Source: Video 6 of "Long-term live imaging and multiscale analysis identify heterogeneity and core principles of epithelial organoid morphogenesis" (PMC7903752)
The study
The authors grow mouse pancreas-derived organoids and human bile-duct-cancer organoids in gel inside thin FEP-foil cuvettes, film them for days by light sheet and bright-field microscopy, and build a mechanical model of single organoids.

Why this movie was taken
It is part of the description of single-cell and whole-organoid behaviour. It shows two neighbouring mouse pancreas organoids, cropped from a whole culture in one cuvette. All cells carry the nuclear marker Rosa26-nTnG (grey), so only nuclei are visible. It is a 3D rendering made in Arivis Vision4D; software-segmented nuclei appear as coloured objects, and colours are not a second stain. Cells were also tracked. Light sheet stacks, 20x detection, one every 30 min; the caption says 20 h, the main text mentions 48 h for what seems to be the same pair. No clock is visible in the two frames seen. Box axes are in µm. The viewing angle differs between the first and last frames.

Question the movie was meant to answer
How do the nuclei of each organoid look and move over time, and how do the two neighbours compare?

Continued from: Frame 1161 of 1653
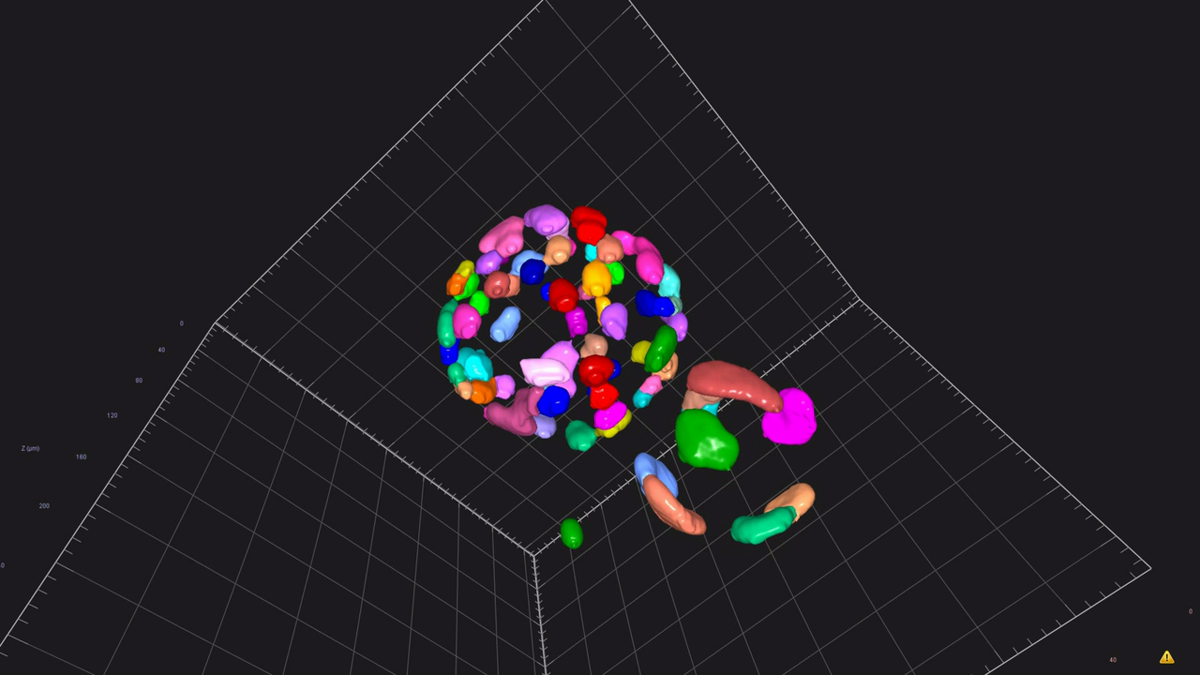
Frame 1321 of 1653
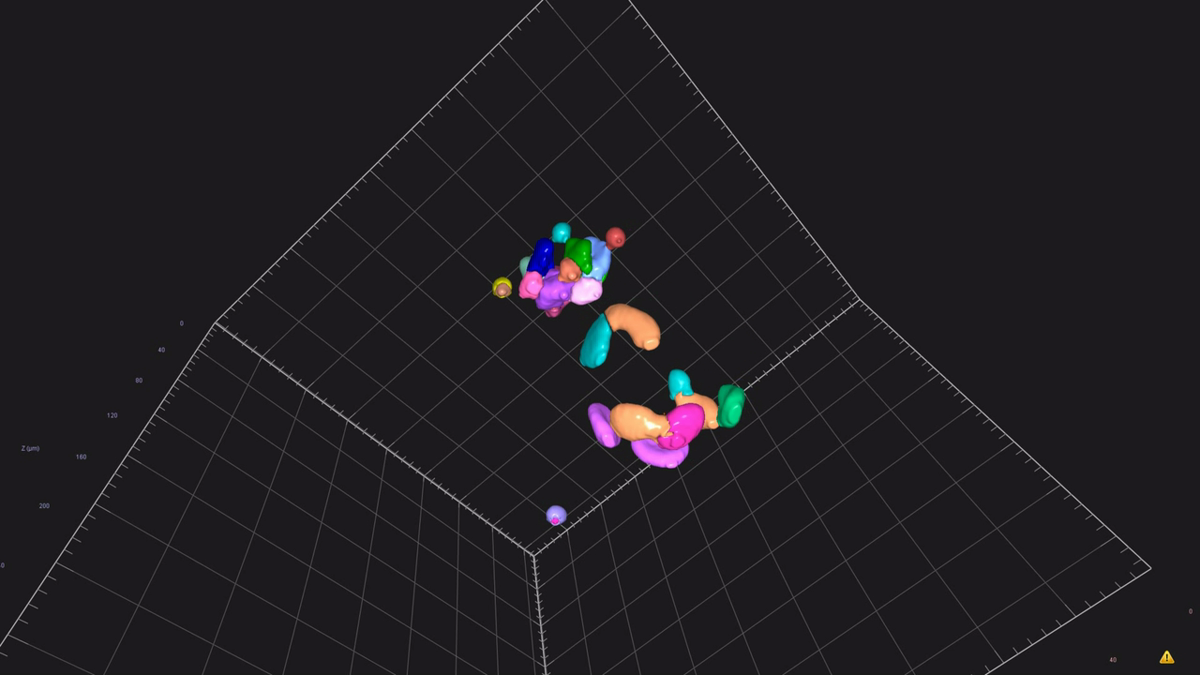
The film is still running backward. Shown this way the larger organoid shrinks, jumps back up by about a third in diameter, then dwindles to a compact knot of about a dozen separable objects. In true order this is its early history again: the knot opens into a shell, inflates to about 138 µm, loses a quarter of its diameter to about 105 µm in a single stack step, and refills. Cells neither vanish nor burst. Segmentation shows the knot becoming a shell of several dozen nuclei, so proliferation may accompany lumen filling, but touching nuclei are undercounted: the object count drops by about a third at the collapse itself, when crowding alone changes. The little bodies beside the knot could be shed or dying cells.

The neighbour keeps roughly eight to ten large nuclei throughout, so the two differ in proliferation as well as size. Its nuclei regroup considerably and, in true order, it moves away from the expanding shell, further than the isolated body drifts, with the distance between the two centres growing about as much as their radii. The growing organoid probably pushes it through the gel.

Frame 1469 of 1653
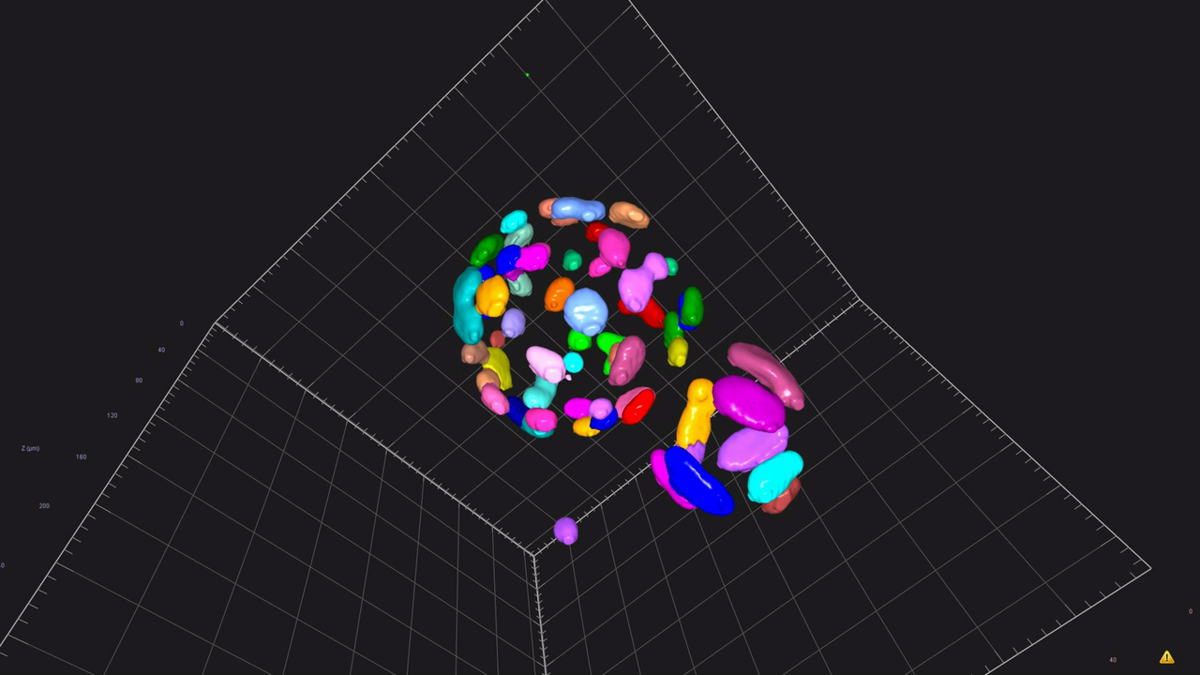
The film reaches its first stack, turns, and then runs forward, so the larger organoid is seen compacting, opening and inflating. Its elongated clump draws into a compact knot, then opens into a shell around a nucleus-free interior. The shell widens to about 138 µm, slowing toward the end. Many nuclei were probably already packed in the clump, since most of the jump in objects comes as merged masses open into separate nuclei. Once they resolve, object number rises much less than the wall area, so each cell probably covers about twice as much wall or more as fluid fills the lumen. Stretching therefore dominates this phase, with some division possible. The shell has not yet collapsed in this pass.

The neighbour keeps its roughly eight to ten large nuclei and widens only from about 75 to 93 µm. It also moves some 40-50 µm away from the expanding shell relative to the isolated body, which itself drifts a little the same way. This supports pushing through yielding gel. Its nuclei also regroup from an open arc into a compact group, probably by turning and rearrangement.

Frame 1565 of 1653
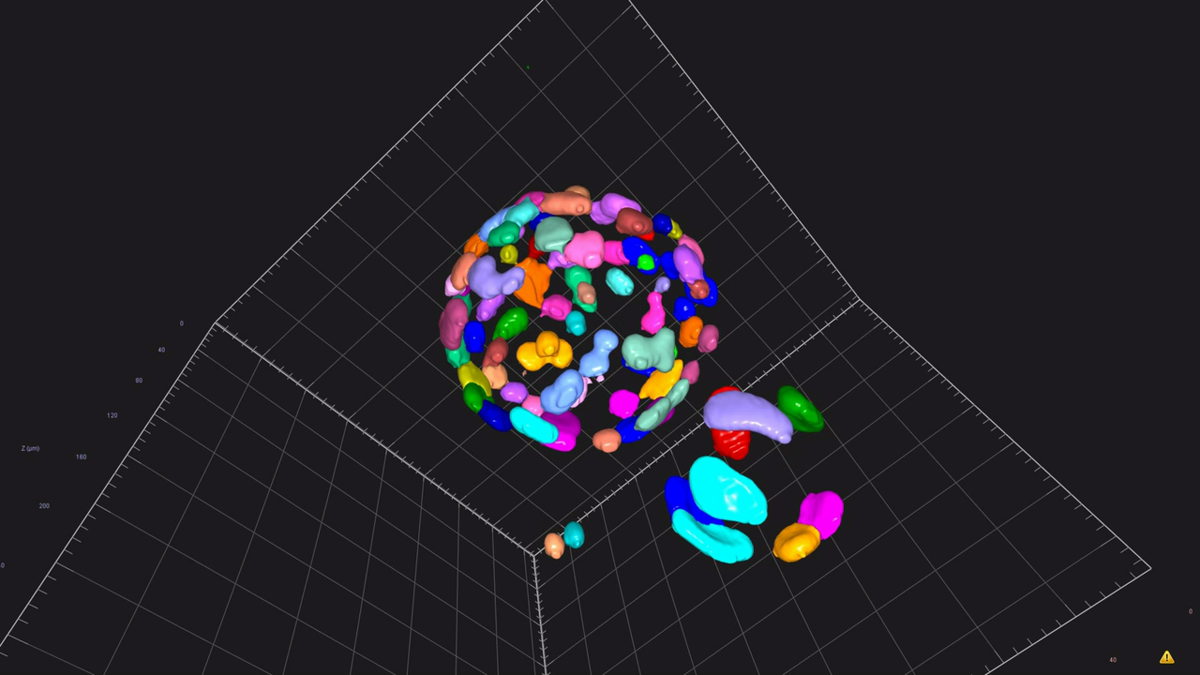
The larger organoid loses pressure once, then refills past its former size, repeating its early history in forward order. In a single stack step, about half an hour, its shell narrows by about a quarter, losing more than half its volume as nuclei crowd together. It regains its old width only after some six hours and ends about 10% broader, just over 150 µm. A brief leak through the stretched wall, elastic recoil and resealing would explain this, though no leak is visible.

Separate nuclear objects now number about a third more than just before the collapse, against roughly a fifth more wall area, so cell division probably accompanies refilling, unlike the earlier expansion, which was mainly stretching. Merged objects still prevent an exact count.

The neighbour does not shrink or follow the wall back during the collapse, and later moves away as the shell regrows, consistent with pushing. Its eight or nine nuclei open into a ring, suggesting rearrangement and modest lumen filling. One appears horseshoe-shaped before rounding up, so it is either strongly deformable or briefly merged with another.

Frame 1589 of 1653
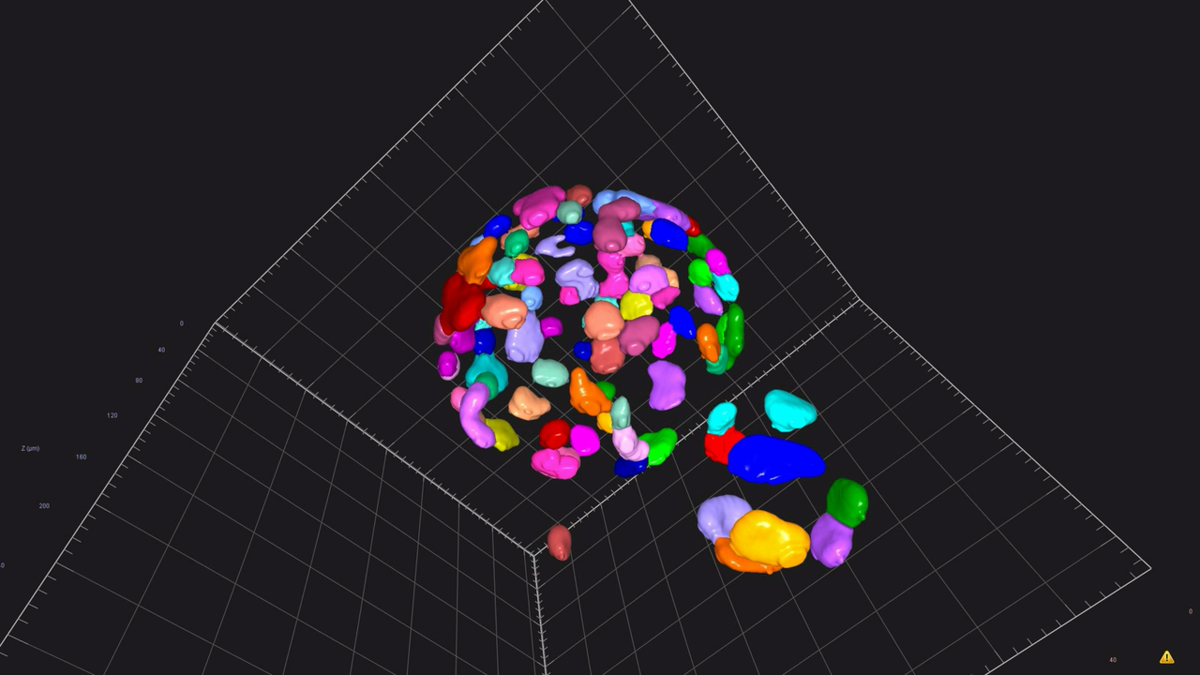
The larger organoid keeps refilling without another collapse, so its resealed wall is holding the lumen fluid. Its shell widens gradually by about a tenth in diameter, which adds roughly a third to its volume and a fifth to its surface. The nuclei still populate much of this larger wall, so added cells may share the growth with stretching. However, one branched, multi-lobed object later gives way to separate nuclei, so part of any gain in objects is merged nuclei being resolved, and no division can be followed.

The neighbour's eight or so large nuclei rearrange rather than multiply: the broad ones facing us shift away from the larger shell, while those closest to it barely move and the far-side pair swings the other way. Such unequal shifts suggest collective turning more than simple pushing, which weakens my pushing explanation for this interval. The near-side nucleus alternates between one and two objects, so its split is not evidence of division.

The two isolated bodies merge into one smaller object, consistent with dying remnants.

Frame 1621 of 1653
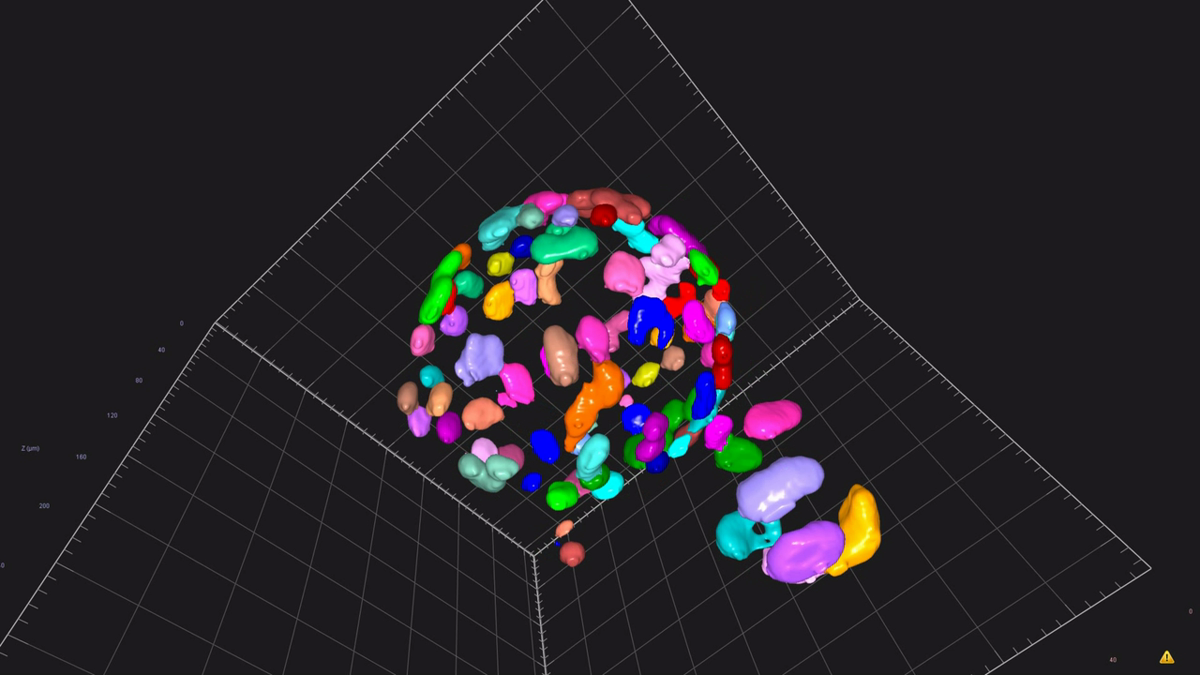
The larger organoid inflates a little further and then levels off, with its shell intact. Its diameter grows by just under a tenth, nearly all of it early, and afterwards stays the same near 170 µm, so lumen pressure and wall tension are probably close to balance again. By the end the nuclei sit far apart on the side away from the neighbour and crowd toward the contact, while the whole shell shifts slightly away. Cells may have moved within the wall, or the shell may have turned. Ragged sheets appear briefly and then resolve into separate nuclei, so the lower final object count does not show cell loss.

The neighbour holds still while the shell widens, then regroups without growing, which argues for its own turning rather than pushing. Its touching far-side pair gives way to what looks like one long curved body, so the two were probably abutting nuclei, or one bent nucleus cut by segmentation, and not daughters moving apart.

The isolated remnants flicker between one and three objects, so their merging was not a real event.

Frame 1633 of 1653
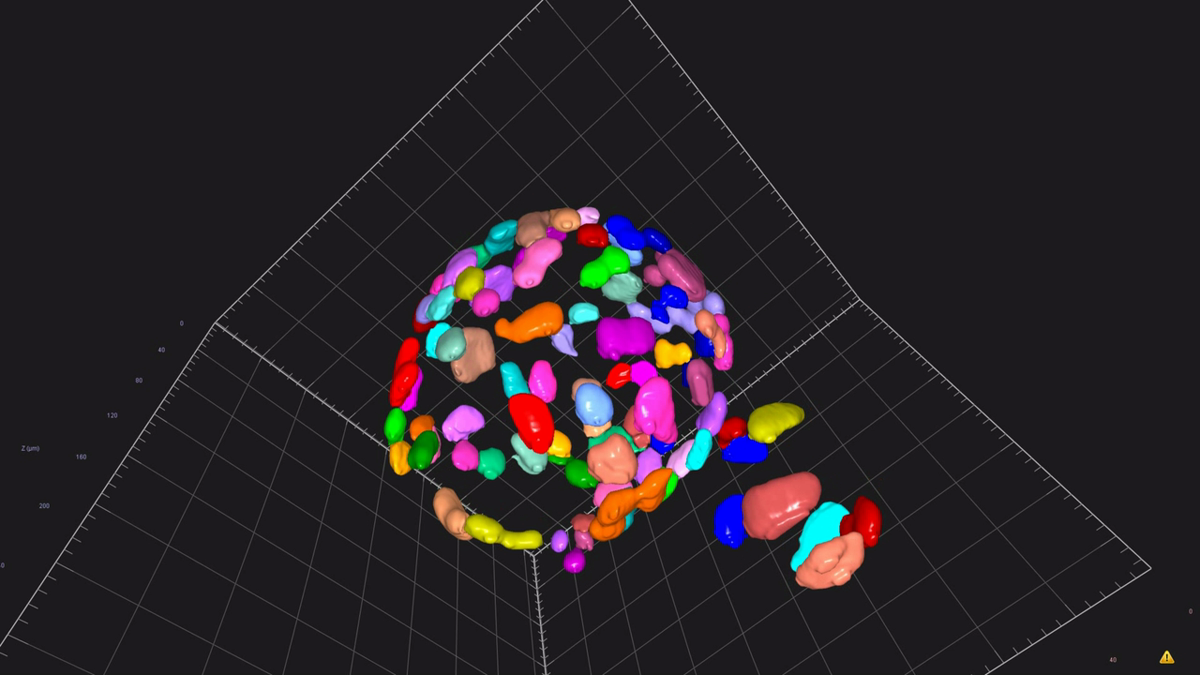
The larger organoid starts inflating again: within about two hours of stacks its shell widens by just under a tenth, from some 170 to 185 µm, and its far wall reaches the isolated remnants, which barely shift. Lumen fluid is therefore probably stretching the wall again after the pause, about as fast as during the refilling after the collapse. Elongated nuclei now lie end to end along that advancing rim, as expected where the wall is thin. Nuclei on the side away from the neighbour look less sparse than before, and the object number does not clearly change, so the earlier unevenness was temporary or partly a segmentation effect, and this widening is mainly stretching. I see no division or leak. The later stillness, with every nucleus unchanged, is a playback hold, not arrested cells.

The neighbour keeps its place and its few large nuclei, so this expansion, directed mostly away from it, does not visibly push it. Its long, curved far-side body gives way to a compact one beside another nucleus. Such rapid switching suggests touching nuclei being grouped differently, with some reshaping possible, rather than division.

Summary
Each organoid is probably a single-layered epithelium around a fluid-filled lumen. Secretion inflates it, wall tension resists, and division adds area. Only nuclei are labelled, so lumen and wall are inferred. At frame 9 both organoids are about 65-80 µm across. One cluster compacts to a knot of about 50 µm, then opens into a shell of many small nuclei, 95 µm at frame 221 and nearly 140 µm by 448. Within one stack step (frames 448-451) it shrinks to about 105 µm, losing more than half its volume. It regains its size by about 601 and reaches 160-165 µm at 837. The neighbour keeps roughly eight to ten large nuclei, which shift and regroup while it widens only from about 75 to 100 µm.

After a playback hold (about 904-1051), segmented nuclei are shown. The same stacks then run backward to about 1348 and forward again from 1360, ending with a few later stacks (1618-1630) in which the shell reaches about 185 µm. Later passes are therefore not independent events. About 88 distinct stacks are shown. At one every 30 min this is roughly 44 h, which fits the 48 h of the text better than the caption's 20 h. The collapse then falls near 19 h and refilling takes about 6 h.

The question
The movie answers it partly. The comparison is clear: one organoid grows about 2.5-fold in diameter and gains resolved nuclei, while its neighbour keeps few, large nuclei and widens by about a third (frames 9, 837, 1633). The larger organoid's nuclei move outward with the wall, spread apart, and crowd together during the collapse (448-451, shown again 1471-1474). During refilling separate objects increase by about a third, slightly more than wall area; before it and at the end, stretching dominates. The neighbour's nuclei move together by about a quarter turn (221-429) and later regroup and shift away from the expanding shell (1360-1469).

Individual fates remain unanswered. No division can be followed, merged or split objects (1057-1161, 1589-1633) make counts inexact, and no tracks or speeds are visible.

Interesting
1. The larger organoid collapses once and refills past its former size while its neighbour does not shrink. This could be a leak through an overstretched wall that reseals. In pancreatic organoids, epithelial leakiness sets lumen pressure [PMC12807866]. I am confident of the shrinkage, moderately of the leak. Test: image a membrane marker and a lumen dye every few minutes, and slow secretion with a CFTR inhibitor.

2. The neighbour's nuclei are much larger, up to about 40 µm long, and do not clearly multiply. Its cells could be polyploid, arrested or a different cell type. The size difference is clear, its cause uncertain, since some objects may be touching nuclei. Test: measure DNA content, EdU incorporation and senescence markers, with a membrane label.

3. The neighbour turns, and is also displaced as the larger shell grows: the distance between their centres rises from about 80 to 115 µm or more, roughly matching the sum of their radii. Its cells may crawl collectively, while expansion pushes it through the gel. I am moderately sure of both. Test: track nuclei alongside beads in the gel, then inhibit actomyosin or Rac and, separately, lumen swelling.

